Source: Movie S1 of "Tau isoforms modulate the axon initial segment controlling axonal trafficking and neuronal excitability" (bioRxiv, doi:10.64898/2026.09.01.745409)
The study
The authors use cultured mouse neurons and neurons made from human induced pluripotent stem cells to ask whether the balance of two forms of the microtubule-binding protein tau (3R and 4R) matters for the axon initial segment (AIS), a specialised stretch of the axon near the cell body, including the movement of organelles through it.

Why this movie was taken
It is an example of the live recordings used to track lysosomes within the AIS. It shows living human stem-cell-derived glutamatergic neurons after 14 days in culture. White is LysoTracker, a dye for lysosomes (acidic organelles); green is a fluorescent antibody against the outer part of Neurofascin-186, added before filming to locate the AIS. The caption does not say whether this neuron had its tau balance altered or was a control. Single panel, inverted epifluorescence, 63x objective, 37 °C; 6.23 frames per second for 30 s, with a printed clock (00:00 to 00:29). A scale bar is drawn, but its length is not stated.

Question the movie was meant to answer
How do lysosomes behave along the Neurofascin-186-labelled part of the axon: do they move, in which directions, and do they pause or stay still?

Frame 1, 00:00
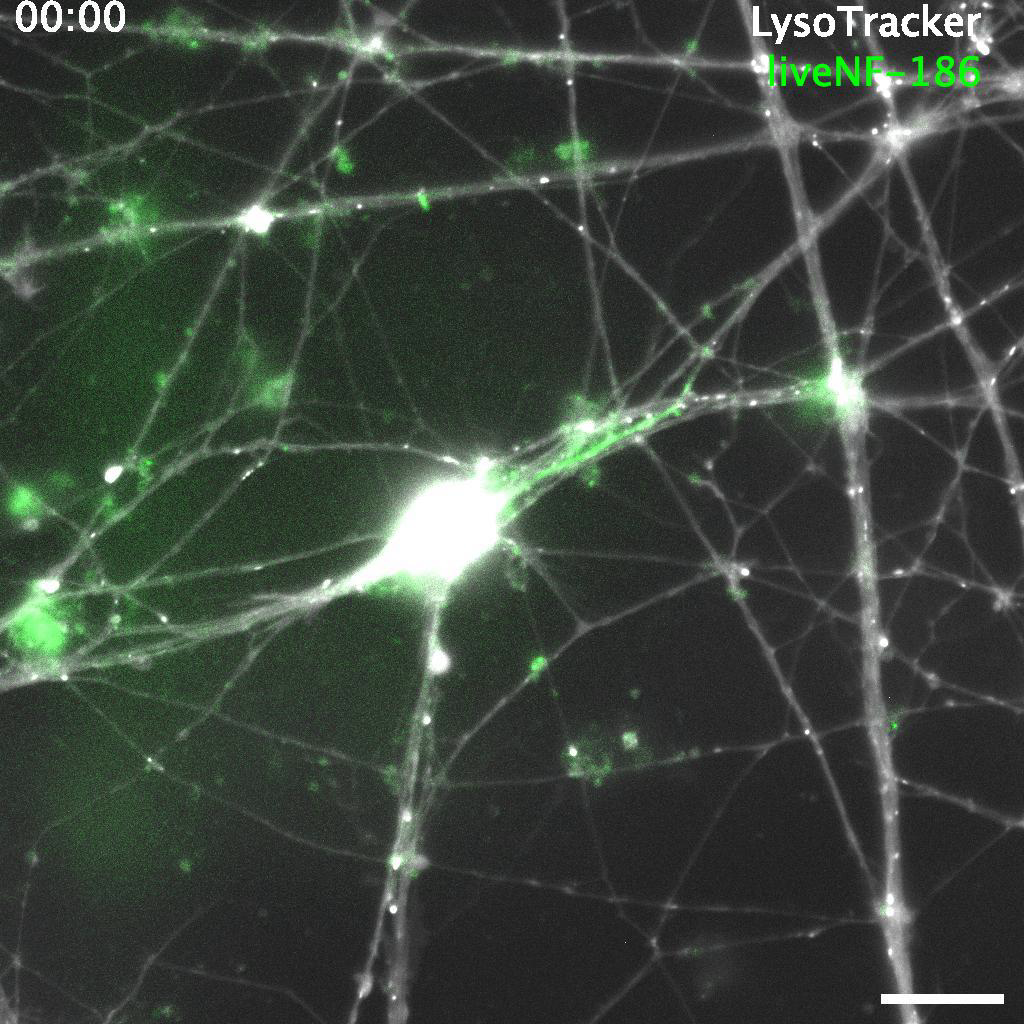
A human glutamatergic neuron is being filmed as it supplies its axon with acidic organelles and takes them back through the axon initial segment (AIS). At the AIS, ankyrin-G anchors Neurofascin-186 and sodium channels beneath the membrane, and the dense actin-spectrin and microtubule scaffold starts action potentials and filters traffic. From other work, axonal microtubules point their plus ends away from the soma, so kinesins carry lysosomes outward and dynein brings the more acidic, degradative ones home (PMC13734103). Tau makes motors pause or detach, and in vitro a 3R form slows both kinesin-1 and dynein more than a 4R form (PMC11130734), so a changed 3R:4R balance could plausibly alter direction, speed or pausing here.

At the start, the soma is packed with LysoTracker-positive organelles, too bright to resolve singly. Neurofascin-186 marks a strand that leaves the soma within a bundle of neurites and then bends out of it into a thin side branch, probably the labelled axon's onward course; scattered patches elsewhere are probably antibody bound to debris. Discrete lysosomes lie along the labelled stretch, but the row of three just beyond it sits in the continuing bundle, past the bend, and may belong to other axons. Some lysosomes look elongated, perhaps from movement during exposure, tubular shape or close neighbours; one frame cannot show which are travelling.

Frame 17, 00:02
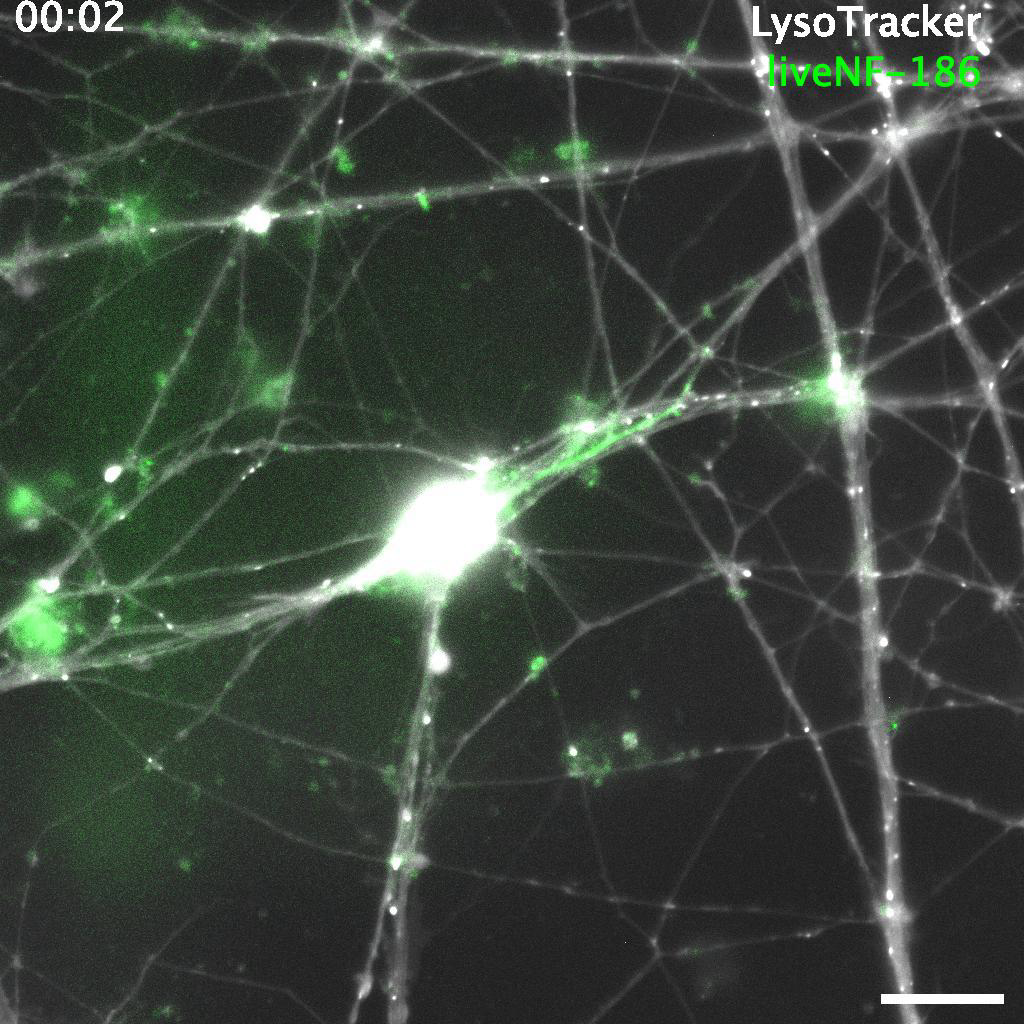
Most lysosomes near this neuron hold their positions over these two seconds, but small ones are already travelling toward the AIS. In the side branch that continues the Neurofascin-186 strand, one lysosome creeps into the bright neurite crossing just outside the label, and a second, farther out, moves somewhat farther the same way. If this branch is the labelled axon, both are going home, which fits dynein. The large LysoTracker-positive organelle beside the strand, the row of three beyond the bend and most puncta in the descending neurite stay put. Outside the AIS, one lysosome in a thin neurite steps a short way from a bright crossing; that neurite's polarity is unknown, so its motor is too.

From other work, fast axonal transport runs at about a micrometre per second, so a steady runner should be displaced noticeably by now. The stationary organelles are probably paused, through tethering to actin or the membrane, or opposing kinesin and dynein, but two seconds cannot separate a brief pause from stable docking. No lysosome has yet passed through the labelled segment.

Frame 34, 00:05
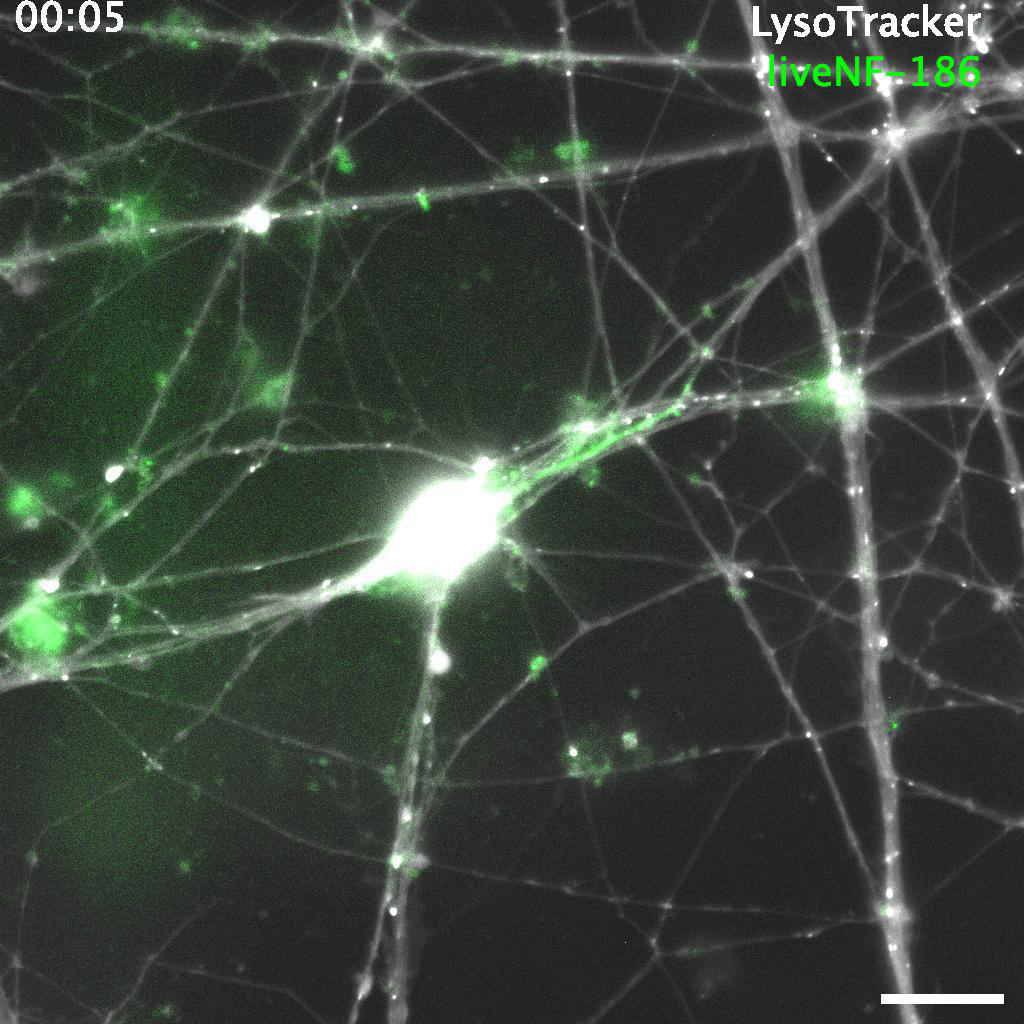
Lysosomes along the labelled AIS are still mostly paused, while small ones in the side branch edge toward it in short, uneven steps. The outer of the two inward movers advances and then stops in the last part of the interval; the inner one creeps on within the bright crossing at the edge of the label. Both moving the same way fits dynein-driven return along one axon, with each organelle pausing on its own.

The large LysoTracker-positive organelle beside the Neurofascin-186 strand, the row of three beyond the bend and the well-separated puncta in the descending neurite have now held for about five seconds. That is longer than a momentary stall, so they are probably tethered or held by balanced opposing motors, though some could yet restart. In the same bundle as the row, a distinct lysosome farther out creeps slightly away from the soma. A local hold on individual organelles would explain that contrast better than a block along the whole bundle, but overlapping neurites mean they may sit in different axons. No passage through the AIS is visible yet.

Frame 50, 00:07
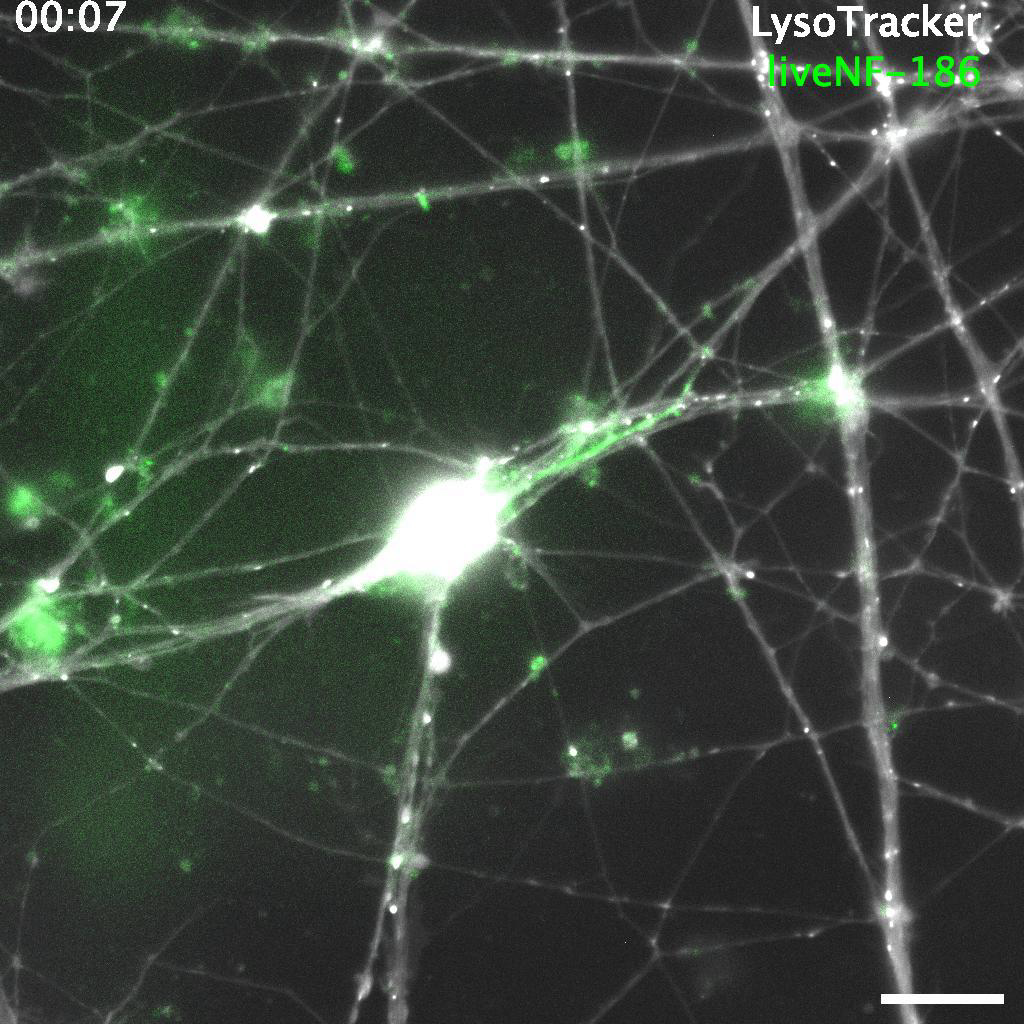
Lysosomes are now leaving the soma into the AIS bundle. A bright, elongated one draws clear of the cell body along the bundle's upper edge, beside the Neurofascin-186 strand, and a second appears at the strand's base and moves outward too. Their direction fits kinesin if they ride axonal, plus-end-out microtubules, but both lie among overlapping neurites, some of which may be dendrites of mixed polarity.

A longer run begins elsewhere. In the thick neurite bundle that crosses beyond the AIS, a large lysosome separates from the bright junction and moves off in fairly even steps, which suggests that one motor type is in control; that bundle's polarity is unknown.

The large organelle beside the strand and the row of three beyond the bend have held for about seven seconds, and the distinct lysosome past the row has all but stopped. The inward lysosome at the edge of the label keeps creeping. Departures and docking therefore coexist in one bundle, which points to control of each organelle rather than a general block at the axon's entrance.

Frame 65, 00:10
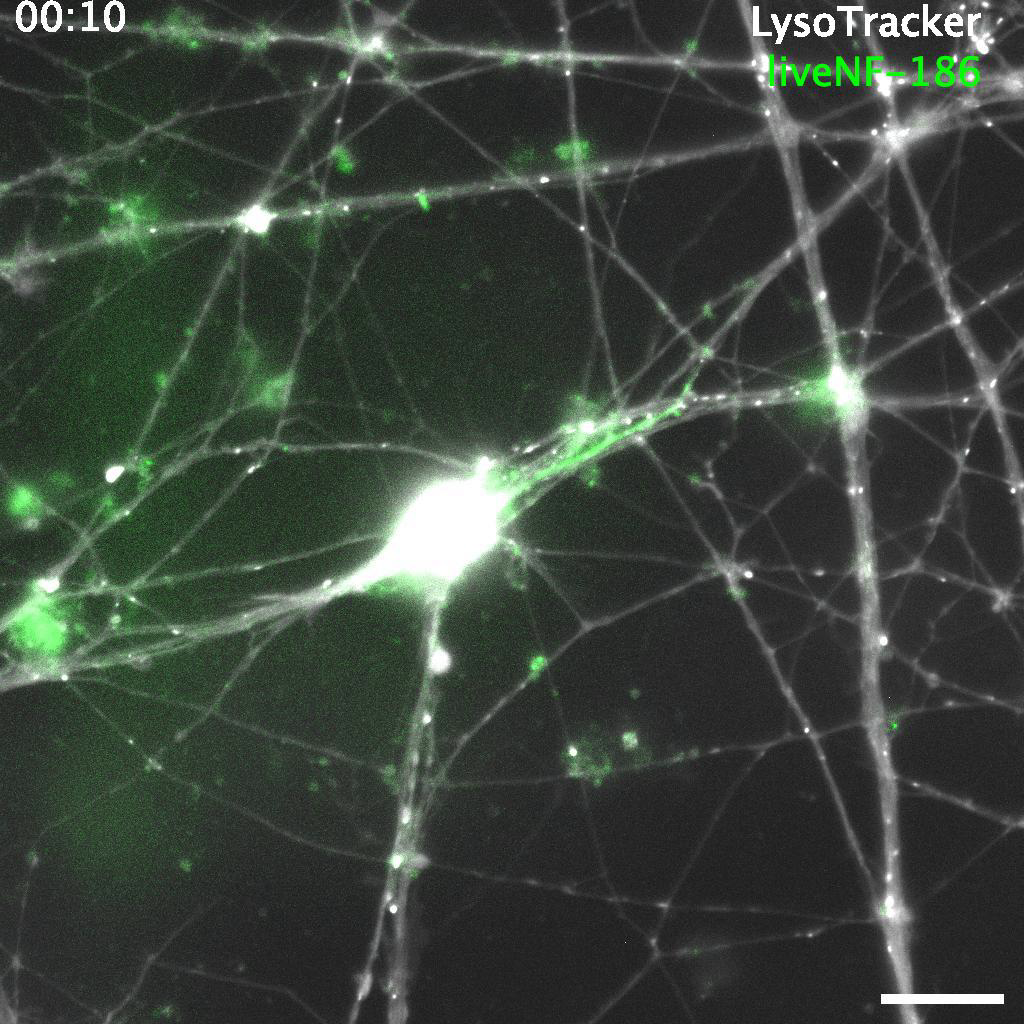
The AIS bundle is carrying lysosomes outward while others stay docked beside the label. The bright, elongated one continues along the upper edge toward the large docked organelle, and the second, smaller one runs quickly outward and upward within the bundle. A third, faint one becomes visible close to the soma on the lower edge of the Neurofascin-186 strand, also moving away. Three outward movers at different speeds suggest separate kinesin teams or separate neurites rather than one flow.

Traffic runs the other way in the side branch: a small lysosome leaves the crossing at the edge of the label and heads toward the strand, as dynein would carry it if this branch is the labelled axon.

In the thick bundle beyond the AIS, the large lysosome keeps moving from the bright junction without stall or reversal. Several puncta stay fixed in that same bundle, so long pauses are not unique to the AIS. The large organelle beside the strand, the row and the distinct lysosome past it hold through this interval, probably by tethering or motor balance.

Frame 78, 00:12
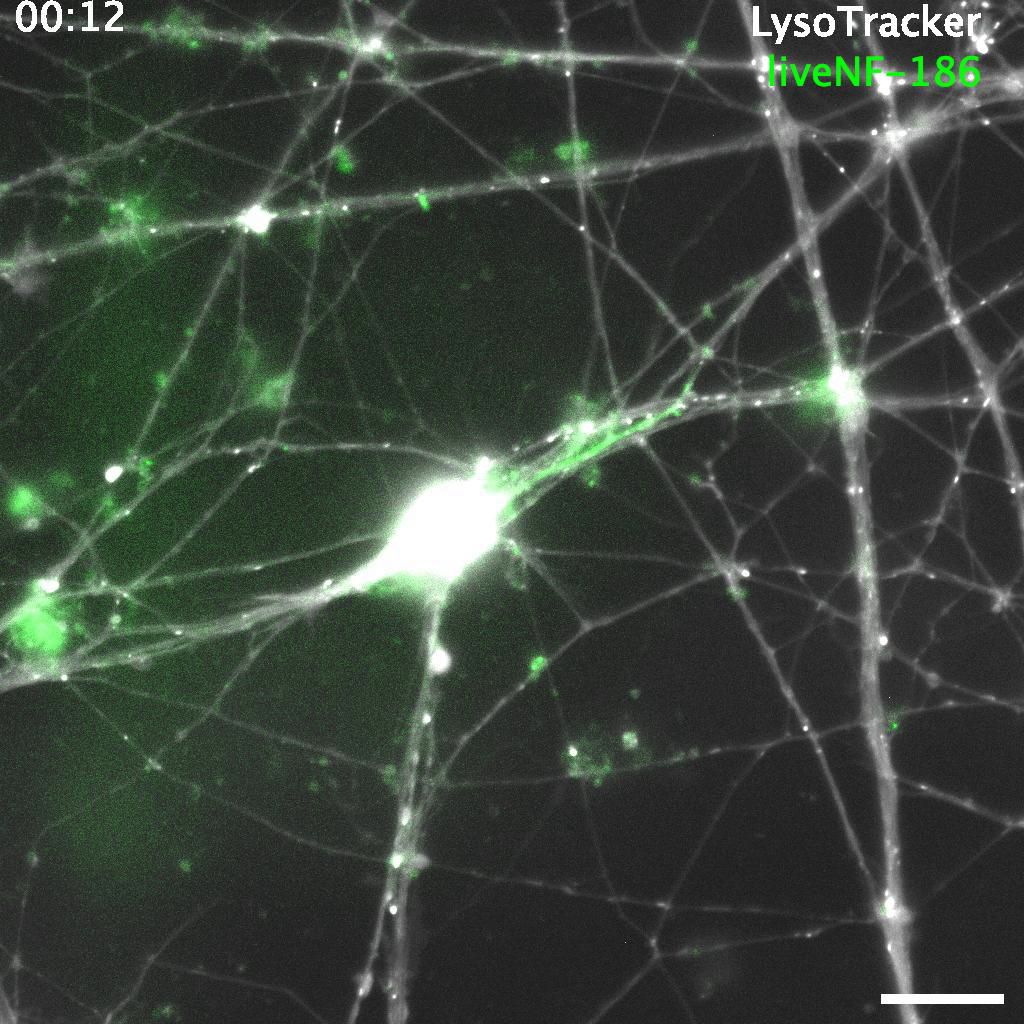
Lysosomes now move in both directions in the region marked by Neurofascin-186. The faint one on the strand's lower edge keeps a steady outward pace, and the two brighter ones above it close on the large docked organelle, also moving away from the soma. In the side branch, a small lysosome travels inward past the crossing into the labelled part. That is the clearest sign so far that the labelled segment is open to traffic, with kinesin the likely outward motor and dynein the likely inward one, though neurite overlap leaves the outward movers' axon uncertain.

Beyond the AIS, the thick-bundle runner keeps moving away from the bright junction in nearly even steps. A lysosome in a thin neurite on the far side of that bundle covers a similar distance in one direction, so active motors and usable tracks are not peculiar to one process.

The large organelle, the row of three beyond the bend and most puncta in the descending neurite have held for about twelve seconds. Since others move close by, their docking is probably local to each organelle.

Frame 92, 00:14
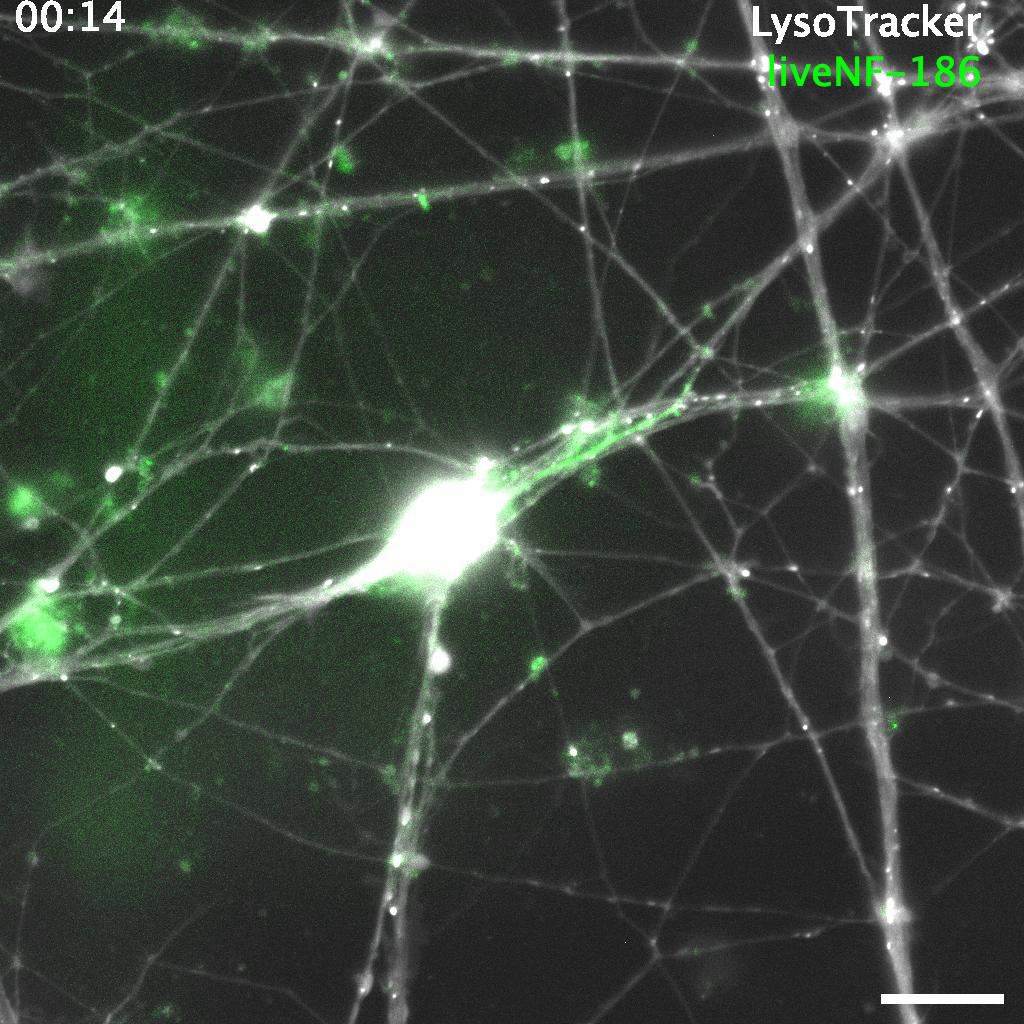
An outbound lysosome halts at a docked one within the AIS bundle. The bright, elongated organelle that left the soma some seven seconds ago slows and comes to rest just on the soma side of the large organelle beside the Neurofascin-186 strand. The smaller one travelling with it is lost in the same cluster, from which a small lysosome then emerges into a fine side neurite, possibly the same one. In other work, recruiting myosin-V stalls kinesin-driven cargo at actin hotspots in the AIS (PMC5581344); something similar could hold organelles here, but simple crowding would look alike.

The stop is not general. The faint lysosome on the strand's lower edge keeps moving outward at an even pace, and in the side branch the small inward one travels through labelled membrane to the bend, where bright neighbours hide it.

In the thick bundle, the long-distance runner slows and barely advances in the last part of the interval, just short of where another neurite crosses, perhaps from fewer engaged motors or an obstacle. The row of three and the main descending-neurite puncta stay parked.

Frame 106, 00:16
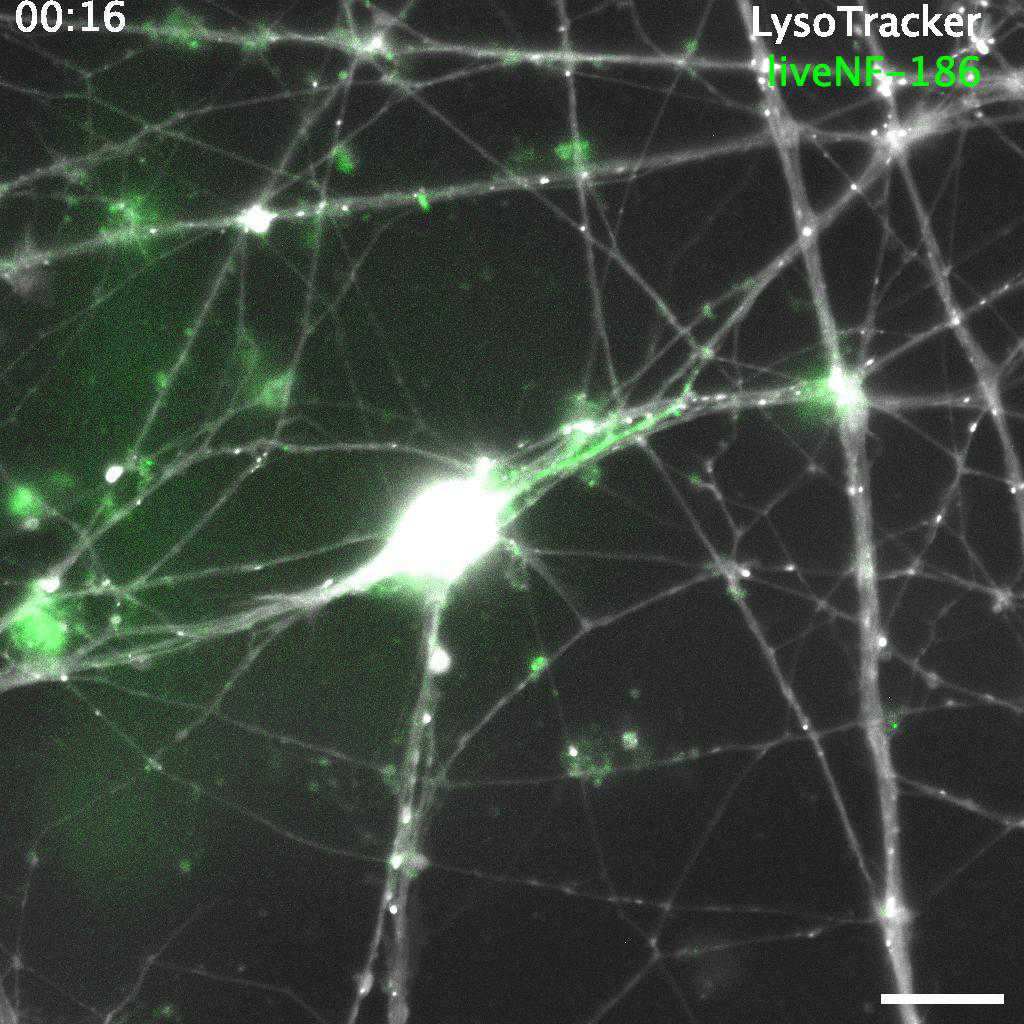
The outbound lysosome that had halted beside the large docked organelle now closes the remaining gap and overlaps it. Widefield blur cannot tell contact or fusion from one passing over the other, but it arrived by a directed run from the soma, so this is not merely a change of focus. The faint lysosome on the lower edge of the Neurofascin-186 strand keeps moving outward, by now well over half-way along the labelled stretch. An organelle can thus travel past the docked one without stopping, on its own track or in a neighbouring neurite.

In the side branch, a small lysosome creeps inward toward the label. Past the row of three, which holds still, the distinct lysosome resumes moving away from the soma after about seven seconds at rest.

The long-distance runner in the thick bundle barely moves for about the first second, then advances the same way into the neurite crossing, so its slowdown was a pause within a longer run. Motor re-engagement or release from an obstacle could explain the restart. The main descending-neurite puncta stay put.

